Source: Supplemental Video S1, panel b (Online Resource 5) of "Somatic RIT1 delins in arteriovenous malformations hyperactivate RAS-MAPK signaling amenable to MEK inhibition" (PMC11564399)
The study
The authors found somatic RIT1 variants in lesions of three patients with arteriovenous malformations. They express these variants in cultured cells and, mosaically, in the endothelium of zebrafish embryos to ask what they do to signalling and vessel development.

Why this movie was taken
To view circulation in the tail of a live, anaesthetised embryo, lying on its side. A Tg(fli1a:Gal4; UAS:RFP) embryo was injected at the one-cell stage with UAS:RIT1(P2)-P2A-GFP, carrying patient 2's variant, plus transposase mRNA. This is a single greyscale brightfield view, with no fluorescent marker shown; blood cells are seen by their own contrast. The vessels of interest are the dorsal aorta and caudal vein, not labelled in the frames. The methods give a 1 s interval for brightfield time-lapses; no clock is printed and the exact age is not stated for this movie. Scale bar 50 µm.

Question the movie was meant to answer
What path does blood take through the tail of this embryo, and how are its tail vessels arranged?

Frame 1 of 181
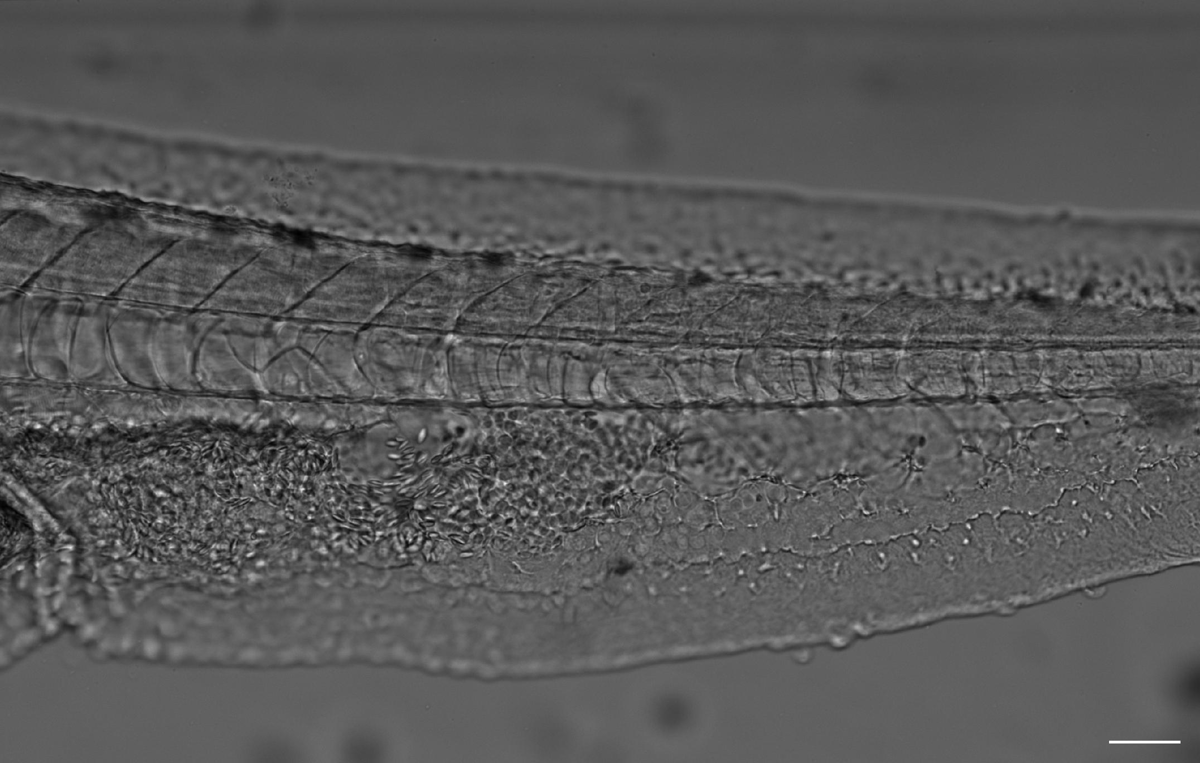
This is the tail of a zebrafish embryo, with the trunk toward the cloacal end and chevron muscle blocks flanking a notochord of large vacuolated cells. Normally the heart drives blood tailward through the dorsal aorta, just beneath the notochord. Near the tail tip it turns into the caudal vein, which returns it headward more ventrally, and the venous plexus between them also houses blood-forming cells. RIT1 is a Ras-family GTPase. Here the patient variant is expressed mosaically from the endothelial fli1a driver, testing whether altered endothelial signalling can disturb the separation of artery and vein. Brightfield does not show which cells carry it.

In this embryo, erythrocytes crowd a ventral compartment roughly 100 µm deep, far broader than the slim paired vessels usually seen in a tail, and I cannot trace a continuous wall separating aorta from vein through it. Slender, edge-on erythrocytes fan out beside a clearer pocket under the notochord, possibly where arterial blood enters the vein. Tailward lie tightly packed, rounder cells, probably erythrocytes seen face-on and pooled, though some could be blood-forming cells. Farther toward the tip, few blood cells are evident. A single frame cannot establish flow, so a shunt that bypasses the distal tail remains a hypothesis.

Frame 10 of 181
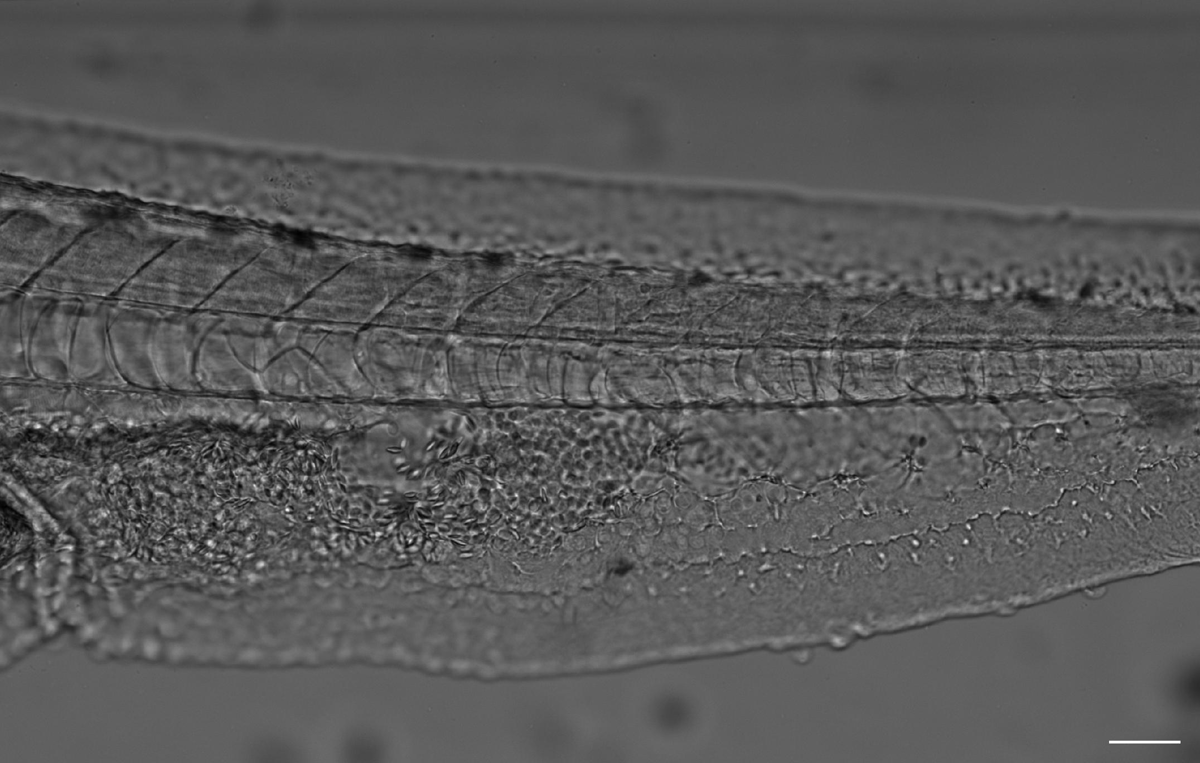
Blood is moving through a local junction beneath the notochord, and some of it probably continues tailward past this point. Beside the clear pocket, slender erythrocytes take up a new arrangement in every frame and cannot be matched there. Others lie in the band under the notochord headward of the junction, so this band is probably the aorta and the thin strand ending at the pocket its floor. The aorta may open here directly into the venous compartment, refining my earlier remark that no wall could be traced.

Single, blurred erythrocytes also pass along two intersegmental vessels that rise across the notochord, about 45 and 150 µm tailward of the strand's tip, and along the dorsal vessel joining them. The far one meets the packed, rounder cells, which rock in place yet change neighbours near it, so that region is still perfused. Headward, only a ventral channel moves, its cells drifting headward as venous return should, while the cells dorsal to it lie still. Nothing here shows that RIT1 caused this arrangement.

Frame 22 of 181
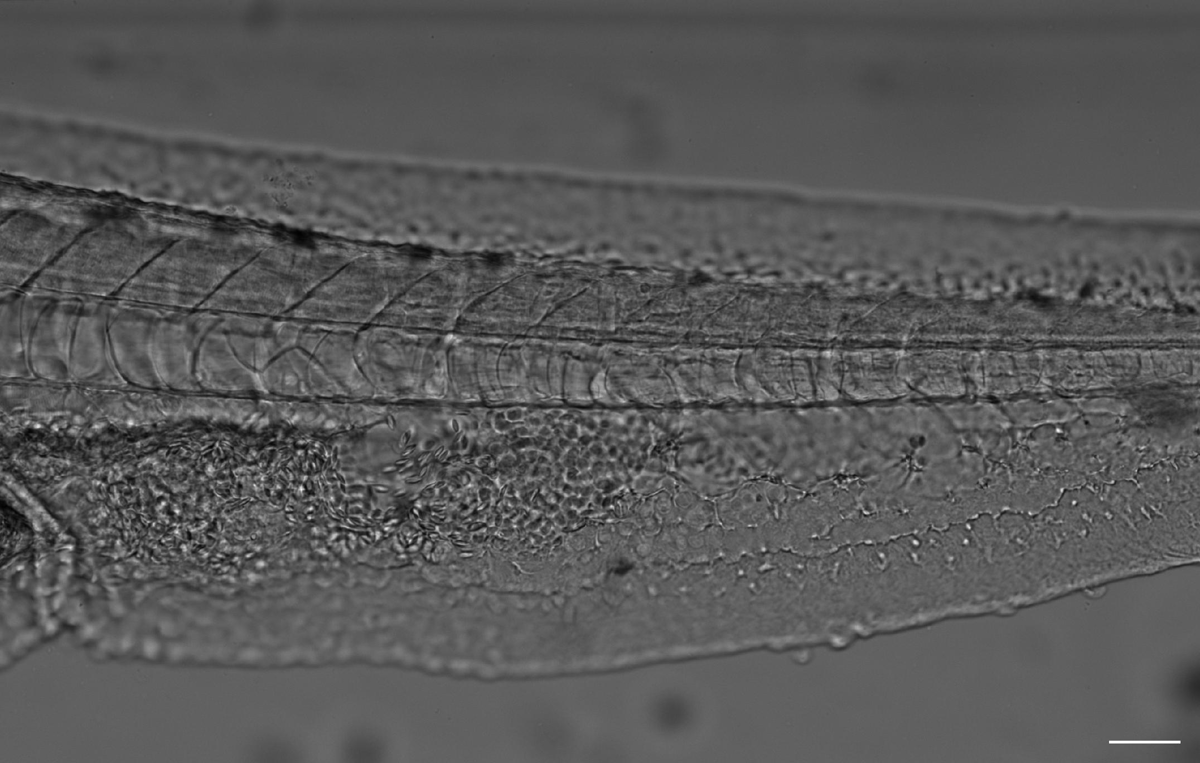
Blood still appears to enter the wide ventral compartment at the same junction beneath the notochord, and the repeated arrivals strengthen that reading. Erythrocytes lie right at the tip of the thin strand more than once, including now, with others scattered through the clear pocket below; at other moments the tip is bare and the cells sit deeper. This fits pulsed delivery from an open-ended aorta. Late in this interval, cells tailward of the spoke-like convergence point keep nearly the same places for two frames, then shift together, and the pool beyond rocks to and fro by about 1 µm. The heartbeat is therefore seen as roughly a two-frame rhythm, although a faster beat sampled once per second could look the same.

Below the pocket, slender erythrocytes keep converging on one spot like spokes while those above them rearrange, perhaps crowded against an obstruction. The rounder cells tailward mostly keep their mosaic, but erythrocytes still pass through the intersegmental vessel at the pool's far end, after a brief slackening. No stream continues toward the tail tip, so blood probably leaves this region dorsally or turns back.

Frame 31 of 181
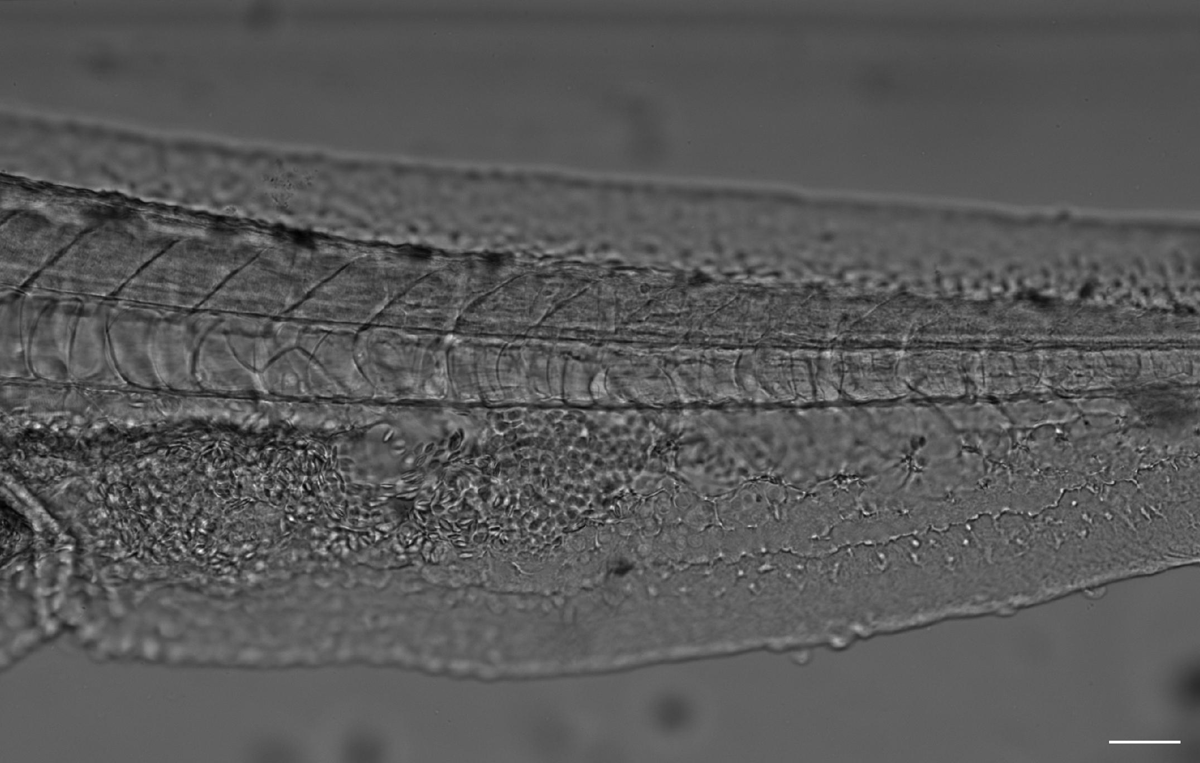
Blood is probably making a U-turn at this junction. Slender erythrocytes repeatedly line up in an arc, from the tip of the thin strand, down the tailward side of the clear pocket, to the crowded cells below. Their arrangement changes from frame to frame, but the arc keeps re-forming, as expected if arterial blood bends ventrally here and joins the venous return. This refines my earlier description: cells mostly skirt the pocket rather than cross it, so the pocket may be a cell-poor eddy on the inside of the bend, or tissue.

The strand itself keeps a fixed, arched shape. Where its tip seems to hook ventrally, the curve is probably the outline of an erythrocyte passing it.

Other slender cells pass tailward of the bend, and single erythrocytes still occupy both intersegmental vessels beyond it. The U-turn is therefore not the only route. The packed pool is slowly rearranged near the far vessel, more than along its ventral edge, so it is being crowded and crossed rather than simply standing still. No stream continues past it toward the tail tip.

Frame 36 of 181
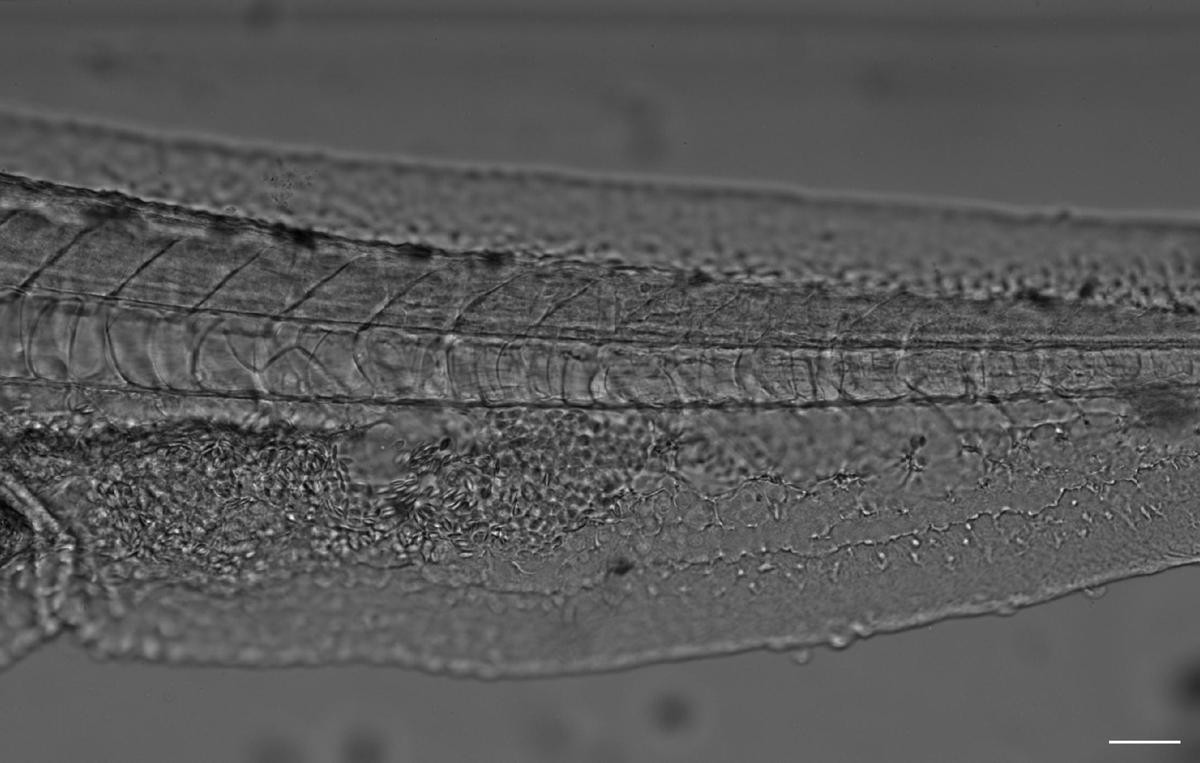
Blood is still entering through the opening at the end of the strand, and the pocket below it now looks like open lumen. A small group of slender erythrocytes lies inside the pocket at first, then a looser chain runs along its tailward side. A moment later other cells sit right at the strand's tip with the chain below them. By the current frame the pocket is nearly clear and the cells are bunched against its tailward edge. This corrects my suggestion that the pocket might be tissue: at least its upper and tailward parts carry cells, while the headward part stays cell-poor, as a sheltered eddy or a piece of tissue would.

The sequence fits small packets of blood thrown tailward, then slowed by the crowded cells and turned ventrally. Cells still cannot be matched here, however, so this apparent progression could be stitched together from different packets.

Tailward, erythrocytes still rise or fall singly through the intersegmental vessels, including the one at the far end of the rounder pool. Part of the blood therefore bypasses the U-turn, although none is seen beyond the pool toward the tail tip.

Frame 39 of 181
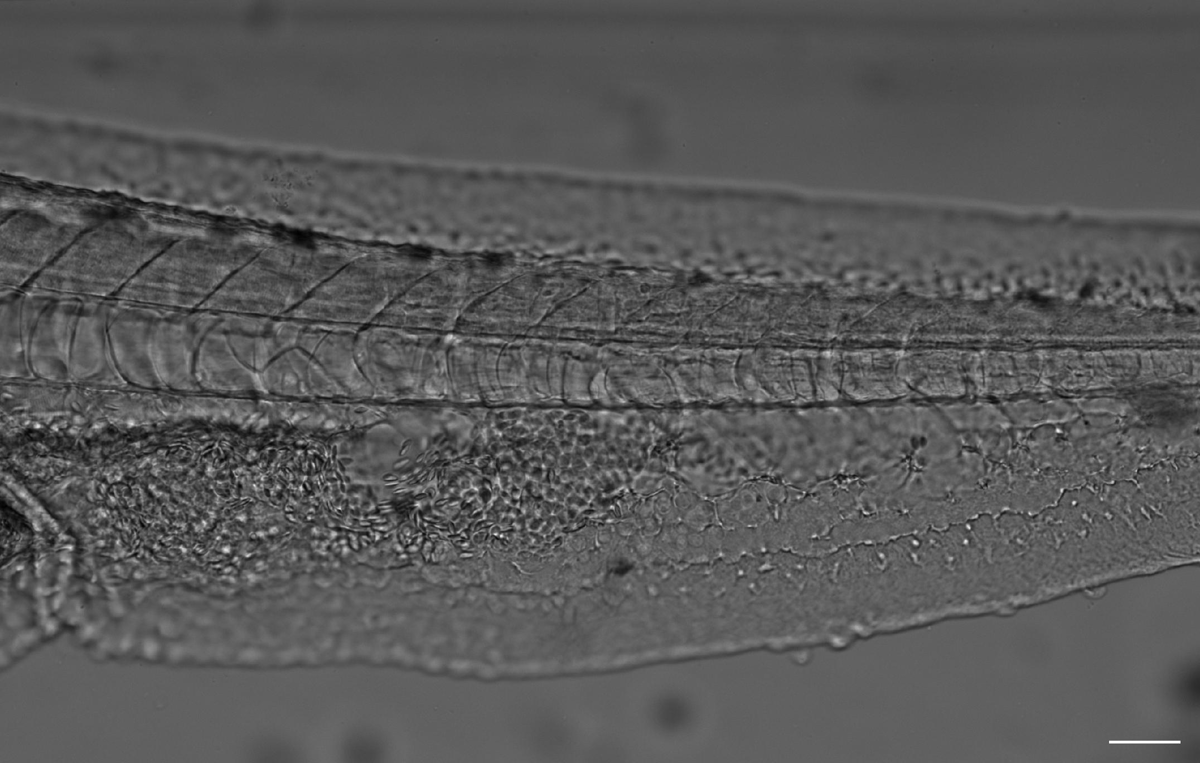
Blood continues to be delivered in small packets through the opening under the notochord and to turn ventrally along the tailward side of the pocket. A single slender erythrocyte lies just below the strand's tip, with others already deeper. A second later the tip is bare and a stack of roughly parallel cells occupies the pocket's tailward half. Now a looser, steeper chain runs down toward the crowded convergence point. Flattened, oval erythrocytes tend to orient with local flow and with one another, so the shared tilt suits a bending stream, though which cells moved where cannot be followed.

The headward part of the pocket stays empty, and slender cells keep lining its headward edge. That could be a sheltered eddy, but a transparent pillar of tissue around which blood turns remains possible there.

Single erythrocytes are still in the intersegmental vessel at the far end of the rounder pool, so that end is not yet cut off, although no stream continues toward the tail tip. The shunt therefore exists beside a smaller dorsal route.

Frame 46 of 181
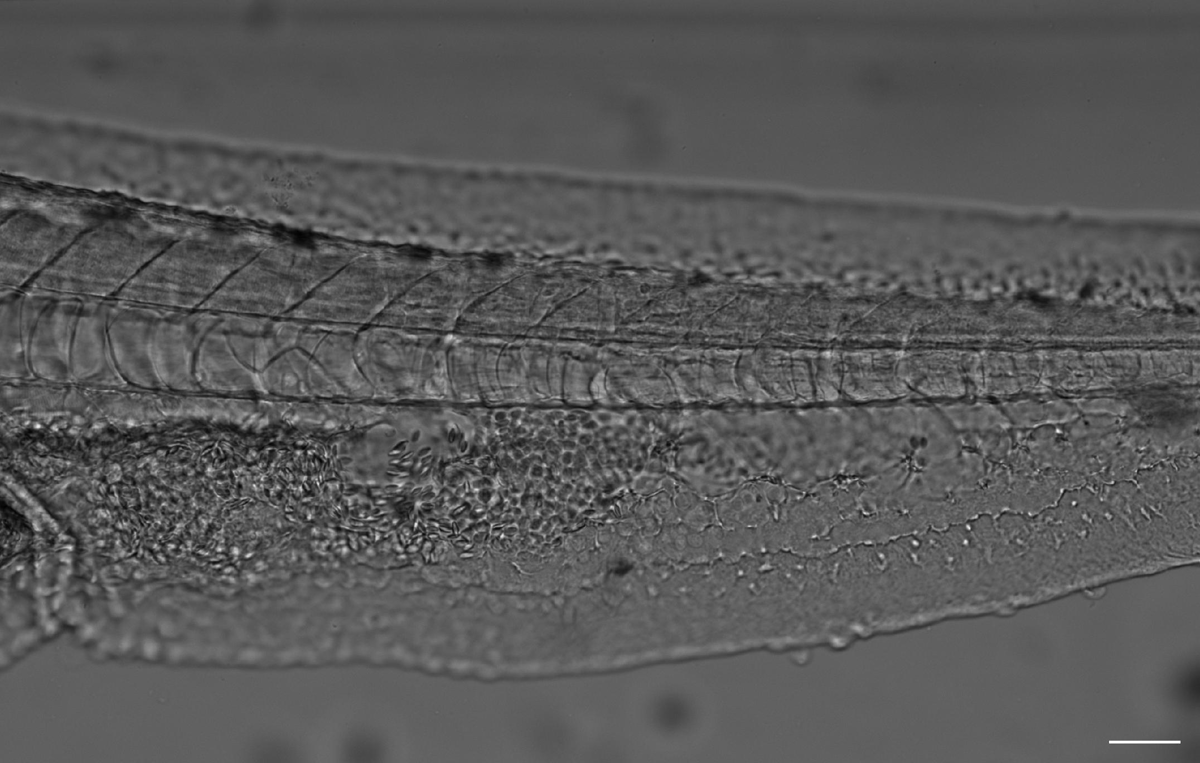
Blood keeps passing through the opening below the notochord, while its most tailward outlet stalls. In the intersegmental vessel at the far end of the packed pool, the quick passage of erythrocytes stops, and one cell is left creeping dorsally by a micrometre or two per frame. That slow climb shows the vessel drains upward, away from the pool. Packed cells have probably choked its entrance, though a loss of driving pressure would look the same. The nearer intersegmental vessel still carries cells.

At the bend, erythrocytes seem to be reoriented as they turn. They hang just below the strand's tip at some moments; at one, the upper cells tilt ventrally and tailward, in line with a jet leaving the aorta. By now a well-spaced group stands steeply with the opposite tilt, above the convergence point. Flattened cells would probably rotate this way as flow slows and bends, so my earlier use of one shared tilt as a sign of the stream's direction was too simple.

Erythrocytes are again seen in the narrow band between notochord and strand, as expected of the aorta. The pocket's headward margin stays empty, leaving eddy versus tissue pillar unresolved.

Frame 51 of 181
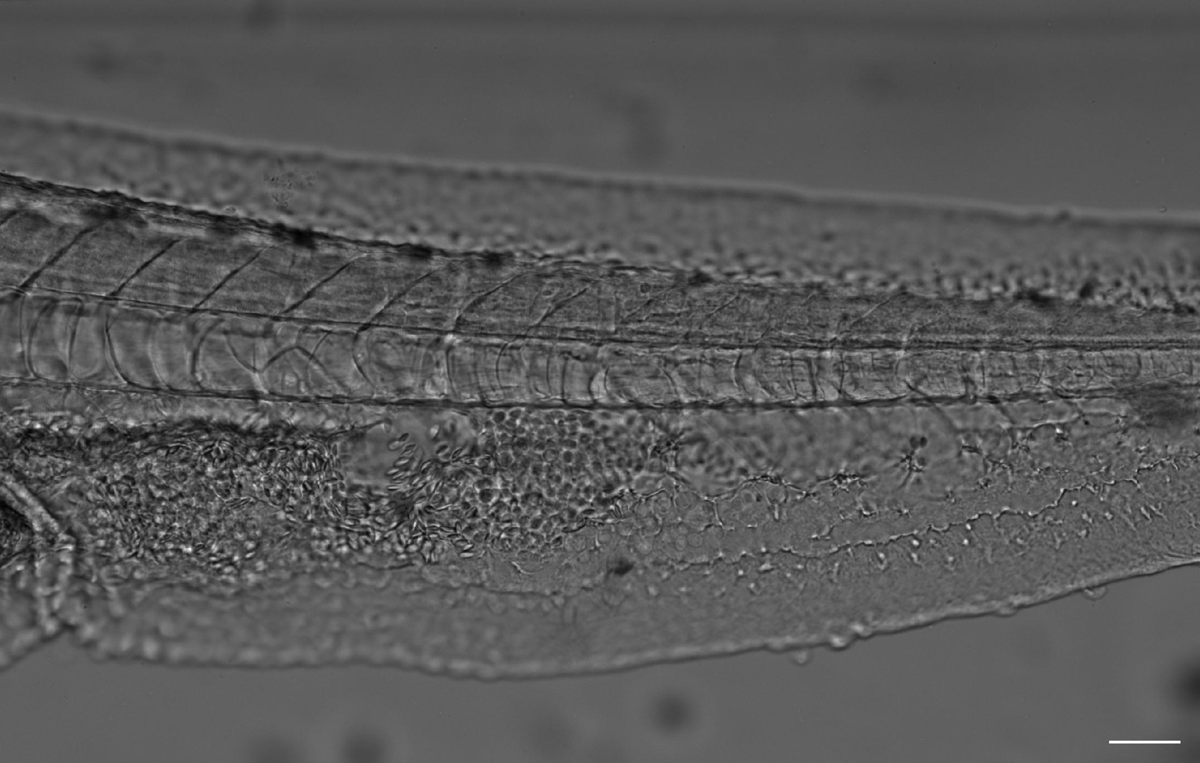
Blood keeps passing through the opening, and the erythrocytes tumble through several orientations as they turn. The steep group first gives way to a tight stack lying nearly along the body axis, then to a column through the middle of the pocket. Next, cells just below the strand's tip tilt tailward and ventrally, and by now a steep group with the opposite tilt is back. Flattened cells rotating around a pulsed bend would do this, but no fixed order can be read from so few frames.

The pocket does not progressively fill, so outflow probably matches delivery. Cells are also present in the band above the strand, again supporting it as aorta. The spoke-like convergence point stays put while its neighbours reshuffle, favouring a fixed obstruction or adherent cells over a passing jam.

Tailward, the far intersegmental vessel remains nearly blocked, its single erythrocyte still creeping dorsally and slowing, while the nearer vessel keeps carrying cells. Blood that passes the bend therefore now has a shorter way out, and the far end of the rounder pool is left without much throughflow.

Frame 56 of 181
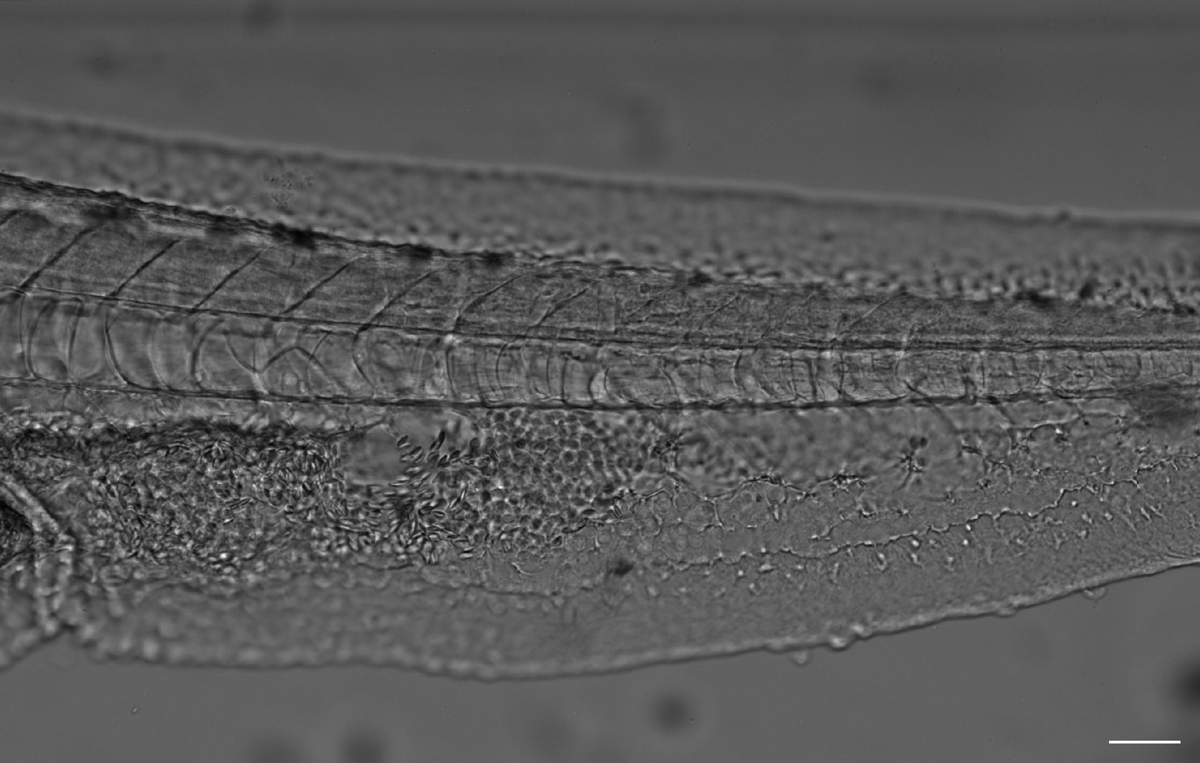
Pulsatile flow is still driving erythrocytes through the opening and round the ventral bend, without a longer cycle that can be relied on. A steep, loosely spaced group gives way to cells lying closer to the body axis. A lone erythrocyte then appears below the strand's tip, followed by another axis-aligned stack. Next, one cell hangs steeply just off the tip above a chain, and finally a steep group with the opposite tilt returns. Similar groups do come back, but the bend as a whole is no more alike five frames apart than at other intervals. The clearest rhythm remains the small to-and-fro rocking of the packed pool about every second frame, which is probably the heartbeat as sampled here.

The strand stays still through this; apparent hooking at its tip comes from erythrocyte outlines beside it.

The pocket's headward part stays cell-free. In the far intersegmental vessel the slowed erythrocyte is still edging dorsally, whereas cells pass freely through the nearer one, so the route past the bend has shortened. No stream runs toward the tail tip.

